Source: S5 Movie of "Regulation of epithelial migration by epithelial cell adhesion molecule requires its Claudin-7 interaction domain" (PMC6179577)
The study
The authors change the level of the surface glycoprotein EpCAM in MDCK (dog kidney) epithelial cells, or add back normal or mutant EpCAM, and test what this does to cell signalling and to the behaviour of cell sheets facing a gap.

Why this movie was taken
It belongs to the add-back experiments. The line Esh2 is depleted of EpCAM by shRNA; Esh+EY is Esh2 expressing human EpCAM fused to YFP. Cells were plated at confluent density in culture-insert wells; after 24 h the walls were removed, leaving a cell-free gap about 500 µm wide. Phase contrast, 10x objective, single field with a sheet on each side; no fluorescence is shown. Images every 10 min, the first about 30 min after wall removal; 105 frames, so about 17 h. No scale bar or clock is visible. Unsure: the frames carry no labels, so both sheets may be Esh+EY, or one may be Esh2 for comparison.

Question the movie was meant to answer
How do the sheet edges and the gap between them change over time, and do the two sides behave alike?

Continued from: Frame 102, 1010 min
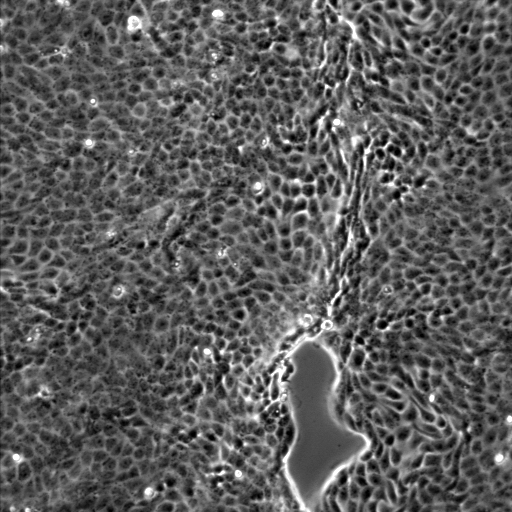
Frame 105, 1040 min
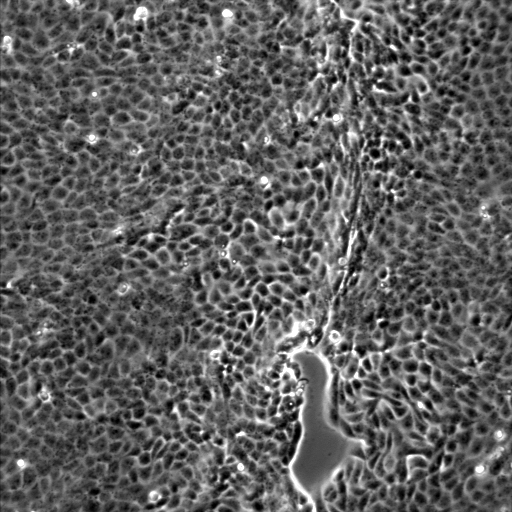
The sheets are finishing closure mainly by moving their flanks together: the pocket's narrow upper part loses about 30 µm of width while its apex recedes only about 20. The raggeder margin gains roughly 15-20 µm and the smoother one about 10-15. Spindle-shaped cells line the smoother margin, consistent with tension along it, while a thin, flat cell extension, probably lamellipodial, fills its pointed recess by 1030-1040 min. Crawling therefore contributes alongside any unseen cable. The lower end now pinches into a seam.

Smoother-sheet particles move about 20-35 µm gapward and downward, so cells still stream toward remaining space; those near the apex become compact. Raggeder-sheet particles gain only about 5-20 µm, confirming a slower rear. Its lobe cells become sharply outlined cobblestones again, so crowding there persists or is redistributed. Narrow cells still line the middle seam; junctions remain unseen.

The movie ends with the pocket open. The sheets clearly behaved differently, the raggeder one closing more of the gap, but without labels EpCAM level cannot be assigned as the cause.

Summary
MDCK sheets close a gap by combining edge protrusion with migration of junction-linked rows behind, then meet and pack. Here cells far behind both margins moved at similar speeds, about 20-35 µm/h, but in different directions. Assuming a 500 µm gap, the raggeder sheet flowed gapward from the first frames, its upper rear covering about 70 µm by 130 min while the margin there gained about 33. Its middle lobe had advanced over 200 µm by 410 min, and its cleft sealed by 530 min. The smoother sheet's margin gained only about 25 µm on average by 410 min, because its cells mostly slid along the margin, collided or withdrew. Its flow turned outward in the lower half from about 430 min and throughout by about 550 min, though its upper half later slid along the margin and away again. The fronts met between about 810 and 850 min, probably first through a thin extension of the smoother sheet, leaving two pockets. Inflow continued, was partly redirected along the seam, and slowed by about 1010 min as cells packed into cobblestones. The upper pocket closed by then; the lower one remained open at 1040 min. Protrusions, junctions and cables are inferred from shape and motion.

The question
The two sides did not behave alike. The raggeder sheet advanced earlier, in thick multicellular lobes, and covered about three-quarters of the gap where the fronts met (0, 410 and 850 min). The smoother sheet was not less motile but less directed before about 530 min, then contributed more (690 and 850 min); in the lower pocket both sides drove closure (850 to 1040 min). The movie therefore clearly answers how the edges and gap change. It only partly answers what the difference means: the frames carry no labels, there is one field, and density or edge damage could matter. Most companion movies are described as comparing two lines, and in all of them one sheet outran the other, so this field may well pair Esh2 with Esh+EY. If normal EpCAM slows Esh2, as the companion movies report for the dimerization mutant, the smoother, slower sheet would be Esh+EY. That is inference; the movie itself cannot assign either behaviour to EpCAM level.

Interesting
1. Rear cells outran the raggeder front most clearly at the start (0-130 min) and after it met resistance (770-930 min), with a reversal at about 650 min. Rear cells may crawl actively and compress the front, rather than being towed. The motion is fairly certain, the mechanism not. Traction and monolayer-stress microscopy would test it.

2. The smoother sheet differed in the direction of cell movement more than in its speed. Its cells may align poorly with their neighbours or with the free edge, or a tensed margin may deflect them along it; confinement by the field hides how far the swirls extend. Confidence in the motion is high, in the cause low. Imaging labelled lines beside an empty gap, with live myosin and ERK reporters, would separate these.

3. Narrow cells still lined the middle seam about 190 min after contact. The sheets may resist mixing, or blocked flow may simply shear cells along the seam. In other work, even genetically identical colliding sheets displace one another along density gradients (PMC9276766), so a boundary need not mean different genotypes. The persistence is fairly certain, its cause is not. Differently labelled sheets in matched and mismatched EpCAM pairings, with E-cadherin and phospho-myosin staining, would distinguish them.

